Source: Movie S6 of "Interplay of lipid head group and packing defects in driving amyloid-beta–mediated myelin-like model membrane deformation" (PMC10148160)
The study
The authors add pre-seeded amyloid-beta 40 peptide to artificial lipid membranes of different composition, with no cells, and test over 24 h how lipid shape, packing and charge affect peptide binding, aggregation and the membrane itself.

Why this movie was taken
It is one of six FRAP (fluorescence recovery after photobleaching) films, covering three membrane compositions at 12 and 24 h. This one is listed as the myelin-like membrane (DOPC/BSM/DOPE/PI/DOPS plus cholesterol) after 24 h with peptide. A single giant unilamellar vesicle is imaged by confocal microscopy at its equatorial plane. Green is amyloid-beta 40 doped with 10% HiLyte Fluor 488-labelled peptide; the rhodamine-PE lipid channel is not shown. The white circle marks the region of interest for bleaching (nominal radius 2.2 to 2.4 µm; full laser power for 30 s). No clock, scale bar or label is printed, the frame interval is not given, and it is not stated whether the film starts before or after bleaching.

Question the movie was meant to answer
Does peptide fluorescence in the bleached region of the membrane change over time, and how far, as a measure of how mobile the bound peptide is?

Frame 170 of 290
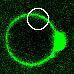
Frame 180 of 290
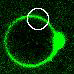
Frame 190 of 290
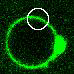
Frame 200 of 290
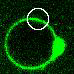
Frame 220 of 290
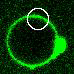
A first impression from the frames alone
The mass changes once from a protruding, rounded body to a flatter cap with a longer contact, and does not return. Up to about frame 166 the mass stands off the bilayer as a rounded body, despite changes in its foot. From frame 170 to the end, every exposure shows a shorter body with a longer contact along the membrane. By eye its protrusion falls by roughly a fifth. My notes put shape changes down to tilt because the foot kept lengthening and shortening, but this flattening did not reverse over about twelve exposures. Peptide-rich condensates can wet membranes and spread on them, so a soft or partly fluid peptide phase that began wetting this anionic bilayer more strongly is a real possibility. A single out-of-plane roll that then held would look the same, and saturation hides the internal structure.

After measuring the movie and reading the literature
Amyloid clump abruptly lies flatter on a vesicle
In one film of one vesicle, a dense clump of amyloid-beta peptide drops from a tall knob to a low cap within one exposure (probably about a second) and stays low; turning or tipping of a lumpy clump is the likeliest cause, but this is untested and softening and spreading cannot be ruled out.

The decisive tests are missing: this film has no z-stack, lipid channel or bleach inside the mass, so what caused the change is untested. The change itself is plain. It is one event, in one mass on one vesicle.

The film holds 30 real exposures, each repeated for about ten frames. Around a vesicle whose fitted radius stays at 25 px, the mass stands 12.5-14 px off the membrane in 17 of 17 exposures, falls from 14 to 9.5 px in one, and stays at 8.5-10 px in 13 of 13. That is about 30%, or roughly 2.8 to 1.9 µm if the bleach circle sets the scale. Contact widens from 17 to 23 px, almost all on one side. Ring width is unchanged, and the vesicle moved no more than usual at that moment.

The new shape is not quite fixed. Contact relaxes from 26 to about 20-23 px, and area in the slice, unchanged at the step, is 12-25% smaller from frame 230. A small patch outside the membrane drifts from 58° to 91° while the mass barely shifts.

A liquid-like phase that began to wet the bilayer would be expected to spread and keep its wider base. Here there is a jump, mostly one edge advances, and the base later shrinks. I favour a lumpy aggregate that turned or tipped so that the slice cut it differently, at about 62%. The support is moderate. Rolling a round knob fails, because that narrows the contact. A search over rigid lumpy bodies found some that match before and after, but only 442 of 221,525 trials, mostly needing large spins, and with widths of 21 px rather than 23 in the best fits. Rotating the old outline in the plane does not work. Edge blur just before the step, which first looked like motion, is modest and depends on how it is measured. Wetting (17%) and a peptide-coated lipid bud (15%) remain open.

None of the other five movies shows the step; the one comparable mass, in S5, holds its shape. Fig. 6 shows a different 24 h vesicle and the text read covers recovery only. The nearest opened paper has rods tipping from end to side attachment on vesicles without spontaneous return (PMC11025115). Aβ40 alone was reported as solid-like aggregates. This is a real but single event, most likely ordinary reorientation.

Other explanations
1. Soft or liquid-like peptide phase starting to wet the bilayer: about 17%. FOR: knob to cap, one-way, area conserved at the step; volume from revolving the profile is similar on average (1702 vs 1682 px3). AGAINST: that volume jumps 1367 to 2099 across the step itself; mostly one edge advanced; contact then shrank; no gradual spreading at this frame rate; no trigger; Aβ40 alone reported as solid aggregates. Decisive test (internal bleach, z-stack) not available.
2. Lipid-rich bud or collapsed vesicle coated with peptide, pulled back onto the parent: about 15%. FOR: masses and bulges in the paper are often rhodamine-PE positive. AGAINST: lipid channel of this film unavailable, so untested; area in the slice later falls.
3. Simple tilt of a round body out of plane: about 3%. FOR: lowers the profile. AGAINST: simulated roll narrows the contact (19 to 16 px at 15°), whereas it widened.
4. Splice, focus jump, saturation or bleaching: about 3%. AGAINST: R, ring width and ring pattern are continuous; the mass is outside the bleach circle.

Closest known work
Nearest opened: PMC11025115 (passages). Rods on giant vesicles go from tip-attached to side-attached, often spontaneously for round-tipped rods, with no spontaneous reverse seen. Same: one-way upright-to-flat change on a vesicle. Differs: rigid synthetic rods held by depletion. Left as new: only that one amyloid mass shows a comparable jump, mechanism untested.
PMC10539446 (opened, passages): glycinin droplets spread on vesicles as salt changes. Same: knob-to-cap profile. Differs: true liquid, imposed trigger.
PMC13106686 (opened, passages): Aβ40 alone forms solid-like aggregates by FRAP, not droplets; notes conflicting reports. Differs: no membrane.
PMC9974441 (opened, passages): Aβ42 oligomers form droplets in 1 M ammonium sulfate, pH 8.5. Differs: peptide and conditions.
PMC10203268, PMC11926106 (not opened, search openings): wetting transitions set by salinity or membrane composition. PMC10214445 (not opened): dumbbell particles wrapped by vesicles.
No paper found showing an amyloid mass abruptly flattening on a vesicle, within this limited search.

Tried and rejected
Display or splice artefact: rejected; frame holds are regular, ring fit and width continuous.
Threshold effect: rejected; same step at 130, 150 and 170.
Large vesicle jump at the step: not found.
In-plane rotation of the same outline: does not fit (0.63).
Roll of an axisymmetric knob: narrows the contact.
Edge blur as a sign of motion: dropped; the first value (3.9 px) shrank to 2.2-3.3 px under other definitions.
Patch movement from 42°: trimmed to 58°-91°, since the 42° peak at frame 180 lies within the foot.
Opened-core shape: dropped because opening clips the flat cap erratically. The first statistics run stopped on missing edge values after the main tests had printed.

